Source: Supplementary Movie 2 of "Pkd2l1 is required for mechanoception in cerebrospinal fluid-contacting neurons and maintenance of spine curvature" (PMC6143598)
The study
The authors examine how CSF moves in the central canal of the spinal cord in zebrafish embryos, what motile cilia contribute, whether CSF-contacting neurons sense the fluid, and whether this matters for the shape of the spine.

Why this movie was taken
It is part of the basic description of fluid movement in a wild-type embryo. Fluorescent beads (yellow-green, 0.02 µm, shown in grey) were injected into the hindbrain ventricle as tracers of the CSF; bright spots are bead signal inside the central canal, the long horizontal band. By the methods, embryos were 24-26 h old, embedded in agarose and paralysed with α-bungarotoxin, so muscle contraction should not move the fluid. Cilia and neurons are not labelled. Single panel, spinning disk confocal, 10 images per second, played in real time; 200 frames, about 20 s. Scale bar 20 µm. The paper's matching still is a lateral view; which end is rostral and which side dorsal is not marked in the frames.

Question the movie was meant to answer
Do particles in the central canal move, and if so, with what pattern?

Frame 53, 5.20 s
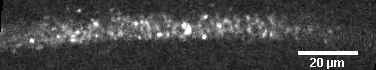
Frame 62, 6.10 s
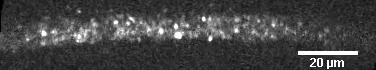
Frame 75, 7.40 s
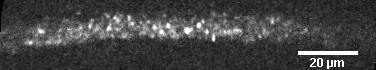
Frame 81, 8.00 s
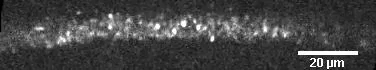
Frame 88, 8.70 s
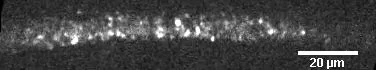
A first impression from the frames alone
The same spot on the wall captures a second cluster after releasing the first. Seen: the first lingering cluster arrives along the near wall at 5.1-6.8 s, stays there with a slow creep of about 1.5 µm, and leaves after 12.5 s. At 18.1-18.7 s another near-wall cluster approaches from the same side, stops within about 1 µm of the same position, and is still there at 18.7, 19.3 and 19.9 s. The notes treat each pause as one particle's reversible sticking. A repeat at one address points to a property of the wall or of the local flow. Inference: this could be a real structure, such as a cilium, the apical process of a CSF-contacting neuron or a junction between cells, or a fixed stagnation zone between driven patches. Two captures in one embryo could still be chance, because near-wall fluid is slow everywhere.

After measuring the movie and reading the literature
One bead clump stuck; the second kept moving
In one 20-second movie a single clump of tracer beads was held on the floor of a fish embryo's spinal canal for about six seconds, but the second clump said to be caught at the same place was still jiggling off the wall when the movie ended, so a special sticky spot is not shown.

The cause of the arrest, the fate of the second clump and repetition in other embryos cannot be tested here. The tests that could be run for a special address came out without support.

Cilia drive cerebrospinal fluid tailward along the floor of the zebrafish spinal canal and back along its roof. The reader saw one bead clump stop on the floor and leave, then another stop at the same address, and suggested a wall structure or fixed flow feature.

One of the two clumps truly stopped. It drifted along the ventral wall, reached x≈213 px at about 6.2 s, sat within 0.3 µm of the wall line for about 6 s with slow creep, and left downstream. While stopped, its step variance matched an immobile spot outside the canal and was about 30 times below its own approach. It was the only one of 34 near-wall tracks to reach this floor. Adhesion or entanglement is inference.

The second was near the same address by 18.6 s, its mean position 1 µm from the first. But it wandered 2.4 µm along and 1.6 µm across the canal, about 1 µm off the wall, with 6 to 12 times the stuck clump's step variance. It ranks 19th of 34 tracks for confinement. The stills hid this wandering, and the movie ends after 1.5 s of it.

The shared address is not unusual. Excluding the first pause, 55% of 94 overlapping near-wall windows are at least as confined as the second clump. With one event per track, dwell addresses did not cluster above uniform or visited-position expectations at four thresholds (p from 0.26 to 1.00). Median near-wall speed at this stretch is ordinary, and 2 of 6 tracks passed faster, at 3.2 and 6.6 µm/s, the latter over only 4 frames.

Against this reading: four of those six tracks moved at 1.4 µm/s or less, a third clump hovered 2-3 µm away before moving on, and net flow may reverse further downstream, though finer bins do not place the reversal near the site. A weak flow feature remains possible, and small numbers would miss it.

The source paper mentions local vortices. Its Fig. 1e ventral kymograph shows two fixed lines, and its other bead figures give no dwell data. The nearest paper, with the same assay, describes recirculation and filters out stuck particles. What remains is one held-and-released clump in one embryo: ordinary sticking, with no demonstrated capture site.

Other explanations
(a) A fixed wall structure that captures repeatedly: ~5%. For: addresses within 1 µm. Against: the second clump is not immobile (19th of 34) and is about 1 µm off the wall; no excess of repeated addresses. Needs labelled cilia/CSF-contacting neurons: untested.
(b) A weak slow or recirculating zone at x 213-221: ~13%. For: three clumps hesitated within about 3 µm; 4 of 6 tracks there at 1.4 µm/s or less; net near-wall velocity is rightward at x 200-235 and leftward at x 235-300 (-1.8 and -1.5 µm/s at 1 and 2 µm depth). Against: median speed there is ordinary, net drift high; the finer-binned a check medians are rightward at x 239-273 and leftward only at x 273-290 (3 tracks), so the reversal is not securely placed near this site. Flow alone does not explain noise-floor immobility of the first clump.
(c) Imaging artefact: ~2%. Against: the reference spot stays put and other clumps move meanwhile.
(d) The same clump returning: unlikely; the first left downstream and the second first appeared upstream.

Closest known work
PMC6989091 (opened, passages), eLife 2020: same 20 nm bead assay in the central canal at 30 hpf. Reports recirculation regions and Brownian bead motion, models vortices between ciliated and passive wall regions, and filters out 'particles stuck in the canal (vertical line in the kymograph)'. Same: stuck beads and local recirculation are known. Left as new: only that one clump was held about 6 s and then released, a single event.
PMC6143598 (source, opened): local vortices; fixed lines in Fig. 1e.
PMC6089837 (opened, passages): same assay in scospondin mutants; no wall dwell in passages read.
PMC10617989 (opened, passages): Reissner fibre touches motile cilia; no bead capture in passages read.
Titles and openings from searches in checks showed no repeated capture site in the canal.

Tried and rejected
First clustering test allowed several events per track and drew the null from positions already weighted by dwelling, biasing against clustering; replaced by a check (one event per track, uniform and visited-position nulls), same answer. Also 5 of 18 later slow tracks fell within about 1 µm of an earlier one. x≈160-166 looked like a better repeat site in the kymograph; no overall excess supports it. A second long dwell, at x≈115 from 10 to 15 s, is less immobile (ranks 2nd of 34), so long dwelling is not confined to x 213. Movie 3 wall kymograph uninformative. Gaussian-fit localisation replaced by centroid tracking checked on an immobile spot. Automatic linking can swap clumps; the key tracks were checked by eye.

